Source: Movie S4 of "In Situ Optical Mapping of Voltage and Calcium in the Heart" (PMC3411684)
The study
The authors build an imaging system with one fast camera and switched LED illumination, and test it with a voltage dye and a calcium dye in rat hearts, both isolated and in the open chest of anaesthetised, ventilated rats.

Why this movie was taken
It is the calcium recording from a heart in the living animal, loaded with the calcium dye rhod-2(AM). The view is the epicardial surface including part of the left and right atria, during atrial fibrillation induced by global ventilatory hypoxia. According to the text no blebbistatin (contraction blocker) was used, so tissue motion may contribute to the signal. Single panel: a normalized fluorescence map in false colour, blue low to red high; the uniform dark blue surround is masked background and the grey border is the plot window. Individual atria are not labelled. The camera ran at about 510 or 530 frames per second; the movie's playback speed is not stated. No clock, colour bar or scale bar is visible in the frames seen.

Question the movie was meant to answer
Can intracellular calcium signals be mapped on this surface in vivo, and how are they distributed over space and time?

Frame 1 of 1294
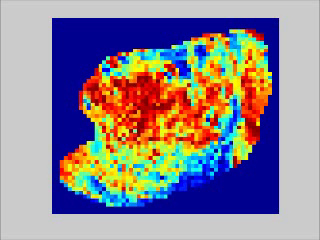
The sheet of muscle in view is the epicardial surface of a living rat's heart, including part of both atria, still perfused by its own blood. Normally the sinus node triggers one wave of depolarization that passes from myocyte to myocyte through gap junctions. In each cell, L-type channels admit a little calcium, ryanodine receptors release much more from the sarcoplasmic reticulum, the myofilaments contract, and SERCA and sodium-calcium exchange clear the calcium. Rhod-2 brightens as cytosolic calcium rises. Here ventilatory hypoxia has induced atrial fibrillation; low oxygen probably favours it by shortening action potentials and slowing conduction. The recording asks whether calcium cycling can be mapped in place, and whether neighbouring regions still cycle together.

At this instant the tissue is not at one common phase: rhod-2 signal is high across a broad central territory, intermediate in the adjoining lobe, and low along that lobe's margin and in a narrow strip separating the centre from another high area at the far edge. This fits regions activated at different times, but one frame cannot distinguish rising from decaying calcium or establish fibrillation. Because the signal is normalized, high does not mean equal calcium concentration everywhere, and unblocked contraction or noise may contribute to the patchiness.

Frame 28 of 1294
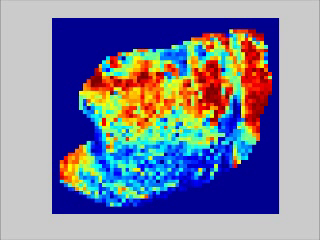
Calcium is now being cleared from most of the lower lobe and much of the central territory, while the far-edge region and the patch of muscle just across the narrow strip have gained it and are reaching their peak. Rhod-2 signal falls first in the lower lobe, then along the central territory's adjoining margin and on into its middle, leaving a high band nearer the opposite margin. This settles the phase of the centre: it was at or near its peak and is now decaying, probably as SERCA and sodium-calcium exchange outpace release. The graded spread suggests recovery following an earlier activation sequence, with the far-edge muscle later in its cycle, though motion could add to it.

The lower lobe's tip stays high, so it is not following its neighbours. The narrow strip is also clearing, its lower part already nearly at its floor and its upper part just past its peak. It is therefore probably muscle further ahead in its cycle than either side, although a groove or vessel cannot be excluded until it is seen to brighten. One orderly decline does not by itself show fibrillation.

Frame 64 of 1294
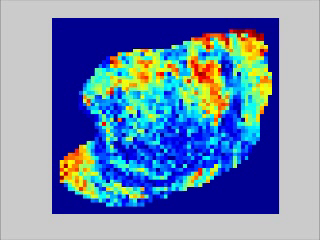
Calcium clearance now reaches nearly all the muscle in view, so the late regions have passed their peak too. The far-edge muscle holds its rhod-2 signal briefly, then loses it quickly, first beside the strip and at its lower end, last toward its outer margin. The patch across the strip decays more slowly, shrinking to a high core and a narrow tail. These staggered declines fit the same clearance occurring at different delays, though local differences in SERCA rate or tissue motion could also contribute. The real time is uncertain: the interval is about 70 ms at one camera frame per movie frame, but only about 23 ms if each map is held for three movie frames, which the frame count and the longer holds in the study's other movies make likely.

The upper part of the strip clears with its neighbours, and its lower part is now at its floor, as expected of muscle ahead in its cycle. The lower lobe's tip and the upper rim remain high. A small patch on the lower margin of the central territory brightens among emerging curved bands; this may be early reactivation, but edge motion is at least as likely. No broad new calcium rise has begun.

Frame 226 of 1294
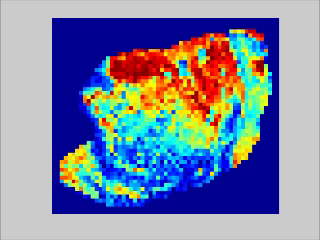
A new calcium wave has crossed the muscle, so the margin patch I hesitated over was probably its beginning. Rhod-2 signal rises first on the lower margin of the central territory, spreads both ways along it and into the lower lobe and centre, and follows the strip's inner border upward. It now peaks at the upper margin while the lower muscle behind has largely cleared. That moving sequence fits depolarization passing between coupled cells, each releasing and then resequestering calcium. The source could be a local focus or a wave entering from out of view.

The lower strip brightens strongly and early, which supports its being muscle ahead of both sides. The far-edge muscle stays low until the arm beside it has climbed past, then rises along most of its length within a short time, only to an intermediate level. The boundary therefore probably delays or weakens conduction, rather than letting it in freely at the lower end.

The crossing takes about 150 movie frames, or roughly 0.1 s if each map is held for three. That is long for a small atrial sheet and would fit slow or roundabout conduction, but there is no scale bar. One broad wave without a visible re-entrant circuit shows organized calcium cycling, but does not itself demonstrate fibrillation.

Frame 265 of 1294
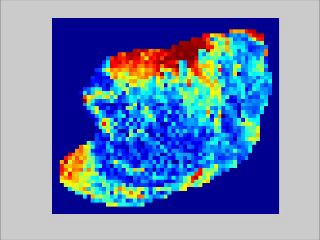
Calcium clearance now follows the wave up through the central muscle: the rhod-2 signal falls from the lower side upward, and the patch beside the strip fades with it. Only the upper margin remains high, and its peak shifts along the margin toward the strip. Those cells were probably activated last, although slower SERCA uptake or contraction could also hold the signal there.

The far-edge muscle falls after reaching only an intermediate level, well below its earlier high. It may have released less calcium this time because it was incompletely recovered or weakly excited across the boundary; motion could also explain the difference.

Meanwhile a small patch on the lower margin of the central territory brightens steadily, and the lower lobe's tip and margin rise. The same patch preceded the last wave about 195 movie frames ago, so the next is probably starting. If each map is held for three movie frames, that cycle lasts about 0.12-0.13 s, or eight per second. In isolated aged rat hearts under oxidative stress, atrial tachycardia had cycles of about 80 ms, with single examples near 120 ms, and fibrillation about 45 ms [PMC6214459]. This rate would therefore sit closer to a tachycardia than to rapid fibrillation.

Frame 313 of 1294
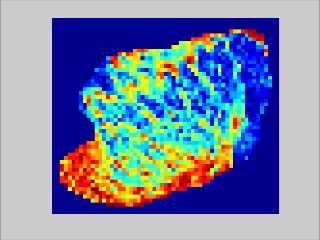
The next calcium wave has begun, confirming that the small patch on the lower margin was its forerunner. Rhod-2 signal grows from that patch along the margin in both directions, while the lower lobe, already rising at its tip, fills in and the lower central muscle starts to follow. The repeated origin suggests a stable focus or a recurrent entry route from outside the view; no returning circuit is visible.

The upper margin is still clearing the last wave, so successive cycles overlap across the sheet, as expected if conduction time is a large fraction of the cycle. The far-edge muscle instead falls to its minimum, leaving a sharp step beside the brightening lower boundary. This supports delayed or weak coupling there, although pixel-by-pixel normalization could sharpen it.

The margin fills outward in sequence, but each part rises slowly, about as slowly as it cleared after the last wave. Calcium release is normally much faster than clearance, and in another recording from this study calcium clearly rises faster than it falls, so temporal smoothing or contraction probably contributes here.

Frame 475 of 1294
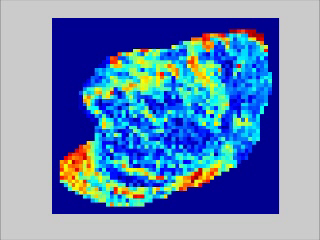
The third calcium wave has crossed the sheet and been cleared, and the next is probably starting. Rhod-2 signal filled the lower lobe and lower centre, then moved up through the central muscle while the lower margin behind it fell. It finished in the patch beside the strip and in the far-edge muscle, which peaked nearly together before both decayed. The lower margin of the central territory is brightening again, about 192 movie frames after its last rise. Such a repeatable interval and direction favour a steady driver, focal or re-entrant outside the view, over disordered fibrillatory wavelets.

The far-edge muscle reached a full high this time, after an intermediate peak last cycle and a high one before. That could be calcium alternans, from incomplete sarcoplasmic reticulum refilling or recovery, but three cycles and motion leave it tentative. Its middle began to rise at the same point in the cycle as last time, so the stronger signal was not an earlier one. Its lower end followed slightly later and stayed weak, so excitation probably reached this muscle mainly from beside the strip rather than across the lower boundary.

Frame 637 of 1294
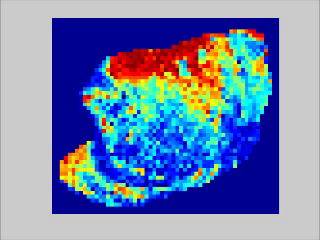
The fourth calcium wave has crossed most of the sheet, and its last-activated cells are at the upper margin. Rhod-2 signal spread from the lower margin in two arms, one up the strip's inner border and one through the central muscle. The arms bent around a low pocket below the upper margin, which filled late as the lower muscle cleared. Faster conduction along bundled fibres, or slower recovery in the pocket, could shape this front. The arms merged and faded without circling back, so no re-entry is visible here.

The far-edge muscle reached only an intermediate level, in its upper part, while its lower end stayed low. High, intermediate, high and now intermediate peaks strengthen the case for alternans, though alternate-beat conduction block at the boundary, or motion, would look similar. The upper margin ended this wave strongly, as in the second but not the third, so two regions may be alternating out of step.

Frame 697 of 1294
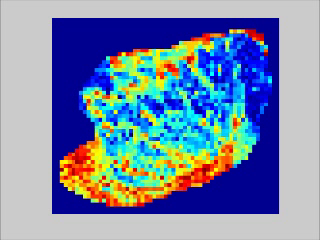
Calcium release is starting the fifth wave along the lower side while the last cells of the fourth finish clearing. Rhod-2 signal in the upper margin falls first at the end farthest from the strip and last beside it, repeating the order after the second wave, so this sequence is a stable feature. Meanwhile the lower-margin patch brightens and extends both ways, and the lower lobe rises soon after it; the lobe's tip, high throughout, rises with the rest of the lobe rather than ahead of it. The patch returns about 190 movie frames after its last appearance, again favouring a regular driver over wandering wavelets.

The far-edge muscle drops to its minimum above, but its lower end now rises together with the adjoining margin, where the third wave began with a sharp step. The boundary is therefore probably passing excitation earlier this time. If alternans is real, this region should now reach a full high.

Thin bands appear across the cleared centre, as they did around the second wave's onset; contraction shifting bundles or vessels probably explains them better than local calcium release.

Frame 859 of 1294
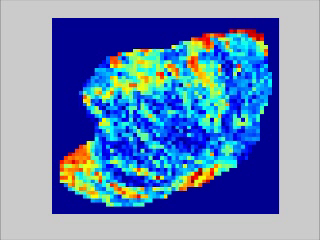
The fifth calcium wave has crossed and been cleared, and the far-edge muscle reached the full high that alternans predicted. Rhod-2 signal filled the lower lobe and margin, then the centre, while a second arm climbed the strip and entered the far-edge muscle from its lower end. That muscle and the patch beside the strip peaked together late, then decayed.

The upper margin rose only modestly, and the low pocket below it never filled, whereas both did in the fourth wave. The centre on the lobe side brightened more than last time, as it did in the third wave, and the strip less. Neighbouring regions therefore alternate in opposite phase across several beats. This probably reflects discordant calcium alternans, which in rat atria has been seen under very fast pacing [PMC8716408], or alternate-beat conduction failure. Motion remains possible: ventricles beating once for every two atrial waves would tug on the tissue at the same rhythm.

The lower strip brightened early and cleared while both sides stayed high, fitting early-activated muscle. The lower-margin patch is returning after about 195 movie frames, so the sixth wave is probably starting. If the pattern holds, the far edge should now be weak and the upper margin strong.

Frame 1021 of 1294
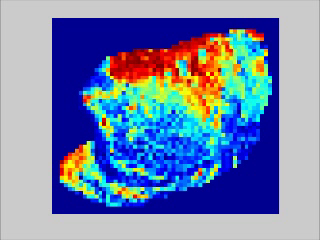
The sixth calcium wave has played out as alternans predicted: the far-edge muscle responds weakly, while the upper margin ends with a strong, broad release. Rhod-2 signal again spreads from the lower margin in two arms, along the strip's inner border and through the centre, around the low pocket. The arms close over most of it as the lower muscle clears, leaving the upper margin active last.

Nearly the same pattern ended the fourth wave, two cycles earlier. Such two-beat repetition favours a regular driver feeding muscle that recovers incompletely, rather than random fibrillatory wavelets.

The far-edge muscle's lower end stays low beside the fully active border, which fits alternate-beat block at that boundary. Its middle and upper part reach only an intermediate level, yet they rise at the same point in the cycle as in the strong fifth wave, about 192 movie frames on. Excitation therefore seems to reach them on time by another route, probably from beside the strip, and they release less calcium. So local block and smaller release may both occur; voltage would be needed to decide. Motion is less likely to reproduce this sequence, but could alter amplitudes.

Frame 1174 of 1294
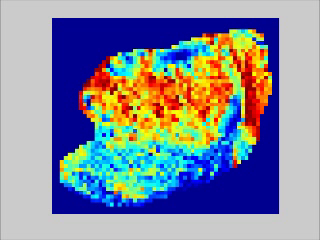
The seventh calcium wave reverses the pattern of the sixth: the far-edge muscle releases strongly while the upper margin responds weakly, as alternans predicted. Rhod-2 signal spreads from the lower margin and lobe into the centre, while another arm crosses the lower boundary and climbs the far-edge muscle, which is now high above its already fading lower end as the lobe and lower centre clear. The pocket below the upper margin stays low.

Rest time alone does not explain the alternation. The far-edge muscle has had nearly the same pause, about 110 movie frames between half-decay and the next half-rise, before its weak and its strong releases, and the pause at the upper margin differs only slightly. A store or release machinery left depleted or refractory by a large release, and recovered after a small one, would fit better. Local conduction block would fit the lower end, and alternating contraction could add motion at the same rhythm.

The lower-margin patch again returned after about 195 movie frames, so the drive stays regular while the response alternates. The lobe's tip, high in every earlier cycle, has started an unusually deep fall. No re-entrant circuit is visible.

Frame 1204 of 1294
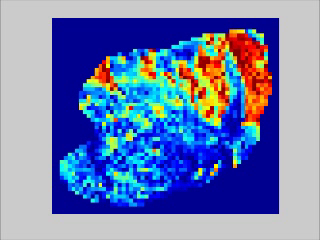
The seventh wave is ending as the third and fifth did: calcium is cleared from most of the sheet, while the far-edge muscle and the patch beside the strip stay active longest. Rhod-2 signal falls through the centre from the lower side upward and toward the strip. The upper part of the far-edge muscle finishes rising while its middle begins to clear and its lower end is already low. This upward order fits excitation climbing through the muscle, with resequestration following in the same sequence. The lower boundary is probably not the only way in, because the middle rose at the same point in the cycle when the lower end was silent.

The pocket below the upper margin never fills, and most of that margin is already low, so its weak response was not simply a late one.

The lower lobe's tip, which stayed high through every earlier cycle, has now fallen with the rest, and much of the cleared sheet is heading below its usual floor. A shift of the tissue or of the signal baseline explains that better than faster calcium clearance. The patch breaks into oblique high bands as it clears, perhaps from contracting bundles. Small spots brighten on the lower margin; they may be the next forerunner, but edge motion could produce them.

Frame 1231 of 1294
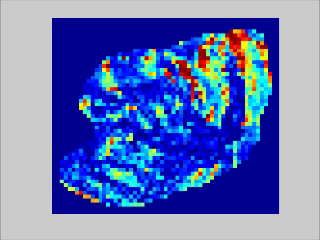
Calcium is being cleared from the last muscle of the seventh wave. Rhod-2 signal in the far-edge muscle drops to intermediate levels from its lower end and middle upward, leaving its upper end beside the strip and a thin outer rim high. This decay follows the order in which the muscle filled, as expected if each cell starts clearance after its own release.

The patch across the strip fades more slowly and unevenly. Its oblique bands stay high in fixed places while their neighbours clear, so slow local resequestration is possible, but displaced bundles or vessels in contracting tissue seem likelier.

The lower-margin spots have persisted and joined into a widening patch, again about 190 movie frames after the last, so the eighth wave is probably starting on schedule. The lower lobe's tip continues its deep fall, and the sheet as a whole is dimmer than at the end of any earlier wave. Several regions are sinking together, so a shifted baseline or displaced tissue is the likelier cause, and levels from here on cannot be compared directly with earlier beats. Only the tip's extreme edge brightens, where motion is a strong suspect. The upper margin keeps dimming as well, so its present low level says little about its calcium.

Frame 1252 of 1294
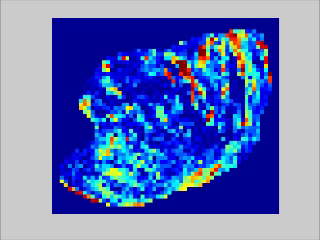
The eighth calcium wave is now under way, so the lower-margin spots were its forerunner. Rhod-2 signal strengthens in that patch and extends along the margin both ways, up toward the boundary with the far-edge muscle and down toward the lower lobe. The lobe's base and adjoining lower centre rise diffusely at the same time, while its tip stays low. The tip fell out of its usual range before this wave began, so its silence may reflect displaced tissue or a shifted baseline rather than a new route into the lobe.

The far-edge muscle is still finishing clearance, its outer part falling from intermediate to low, as the front nears its lower boundary. If the two-beat order holds, this muscle should now respond weakly and the upper margin strongly.

Across the strip, the tissue between the oblique bands has cleared, yet the bands barely change. Such fixed, sharp retention favours displaced bundles or vessels over slow SERCA uptake.

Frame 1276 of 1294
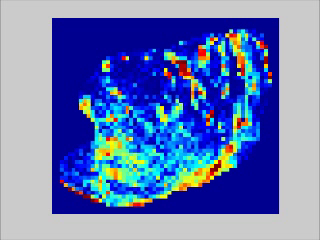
The eighth wave is recruiting the lower half of the sheet. Rhod-2 signal climbs steadily along the lower margin and lobe base, then spreads into the lower and middle centre, with a diffuse leading edge rather than a crisp front. A second arm continues along the margin to the boundary and starts up the strip's inner border, where a short column beside the strip brightens. An arm beside the strip opens strong and weak far-edge beats alike, so it does not yet tell which pattern this wave will follow.

The far-edge muscle has not joined. Its outer part keeps clearing, and its lower end stays intermediate to low beside the strongly active margin. By this point in the fifth and seventh waves the lower end was already rising, which fits block or delay now, but the third wave also began with such a step, so the outcome is open. The upper margin and pocket remain low, and they would not be expected to rise yet on either kind of beat.

The lobe's tip stays dim while its base rises, though its earlier collapse makes that hard to read as conduction. The oblique bands dim only slightly in place.

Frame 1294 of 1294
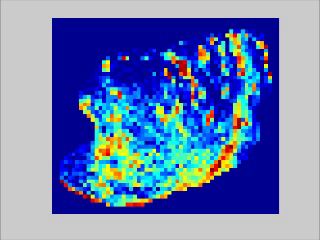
The eighth calcium wave keeps recruiting muscle from the lower side upward, and the recording ends before it finishes. Rhod-2 signal strengthens in the lower centre and lobe base, spreads through the middle centre, and begins to lift the lower fringe of the pocket, while the patch on the lower margin where it began levels off. That patch crests on schedule but lower than in earlier waves, as expected from the general loss of signal since the seventh wave; a truly smaller release cannot be excluded. The arm beside the strip also intensifies and extends upward. The diffuse, gradual rise still suggests smoothing or contraction superimposed on calcium release.

The far-edge muscle remains low beside the active column, but at this stage of the cycle most of it was low before strong and weak responses alike. Only its silent lower end leans toward a weak beat, and the third wave shows that this is not decisive. The upper margin is still quiet, so its predicted strong release remains untested. The oblique bands persist, some brightening while others fade, which again points to displaced structures.

Overall, calcium cycling can be mapped here in vivo. It looks like a regular drive with probable spatially discordant alternans; fibrillation and its source remain undemonstrated without voltage.

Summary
Atrial myocytes pass depolarization through gap junctions. Each cell then releases calcium, mainly from the sarcoplasmic reticulum, and clears it through SERCA and sodium-calcium exchange; rhod-2 follows that cycle. At frame 1 much of the sheet was high, and by frame 64 most was clearing. Repeated waves then began at one patch on the lower margin and moved into the lobe, up through the centre and beside the strip. The second wave was ending at the upper margin at frames 226–265; the third began by 313 and had cleared by 475. The fourth was ending at 637, the fifth began by 697, the sixth was ending at 1021, the seventh cleared at 1204–1231, and the eighth was unfinished at 1294.

Onsets recurred every 192–195 movie frames. Each map is probably held for three movie frames, which would make a cycle about 0.12–0.13 s, or eight per second; one camera frame per movie frame would give 0.37 s. The shorter cycle is nearer to rat atrial tachycardia (about 80 ms on average, with examples near 120 ms, in isolated aged hearts) than to fibrillation at about 45 ms [PMC6214459]. Far-edge and upper-margin muscle took turns responding strongly through seven waves. From the seventh wave on the whole sheet dimmed below its earlier floor, so late levels are not comparable.

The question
The movie answers the question partly. Calcium-related signals can be mapped in vivo: broad regions rise and fall in a repeatable order that noise would not produce. Frame 265 shows late activity at the upper margin, frame 697 a new wave at the lower margin and lobe, and frame 1204 late activity in the far-edge muscle and the patch beside the strip. The distribution is therefore staggered in space and regular in time, with regional strength changing between beats; the whole pattern repeats better after two beats than after one.

Unblocked contraction, normalization and the unstated playback speed prevent firm readings of amplitude or speed. Rises about as slow as decays, fixed oblique bands at frame 1294 and the late fall of the baseline suggest smoothing and motion contamination. Fibrillation and its source are not shown.

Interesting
1. The far-edge and upper-margin muscle alternate in opposite phase (frames 637, 859, 1021, 1174); the lobe side of the centre strengthens with the far edge, the strip with the upper margin. This could be discordant calcium alternans, seen in rat atria paced much faster [PMC8716408]. Pauses before strong and weak far-edge beats are nearly equal, so rest time alone does not explain it. Ventricles beating on every second atrial wave could also add motion at this rhythm. Confidence is high that the pattern is real and low on its mechanism. Simultaneous voltage mapping with an ECG, motion correction and pacing at several rates, with and without hypoxia, would test it.

2. The lower-margin patch leads each new wave (frames 265, 697, 1252). A regular focus, a re-entrant circuit out of view or ordinary sinus entry could explain this. Confidence is high in the repeated order and low in the source. Wider voltage mapping with an ECG, then local ablation, would locate it.

3. The lower end of the far-edge muscle is activated early in some waves (frame 1174) and silent in others (frame 1021), yet the muscle above it rises on schedule every time. Excitation may therefore have two ways in, one of them blocked on alternate beats, perhaps where the two atria meet. Confidence is moderate in the timing and low in the route. Pacing each side, then staining for connexins and fibre direction, would test it.

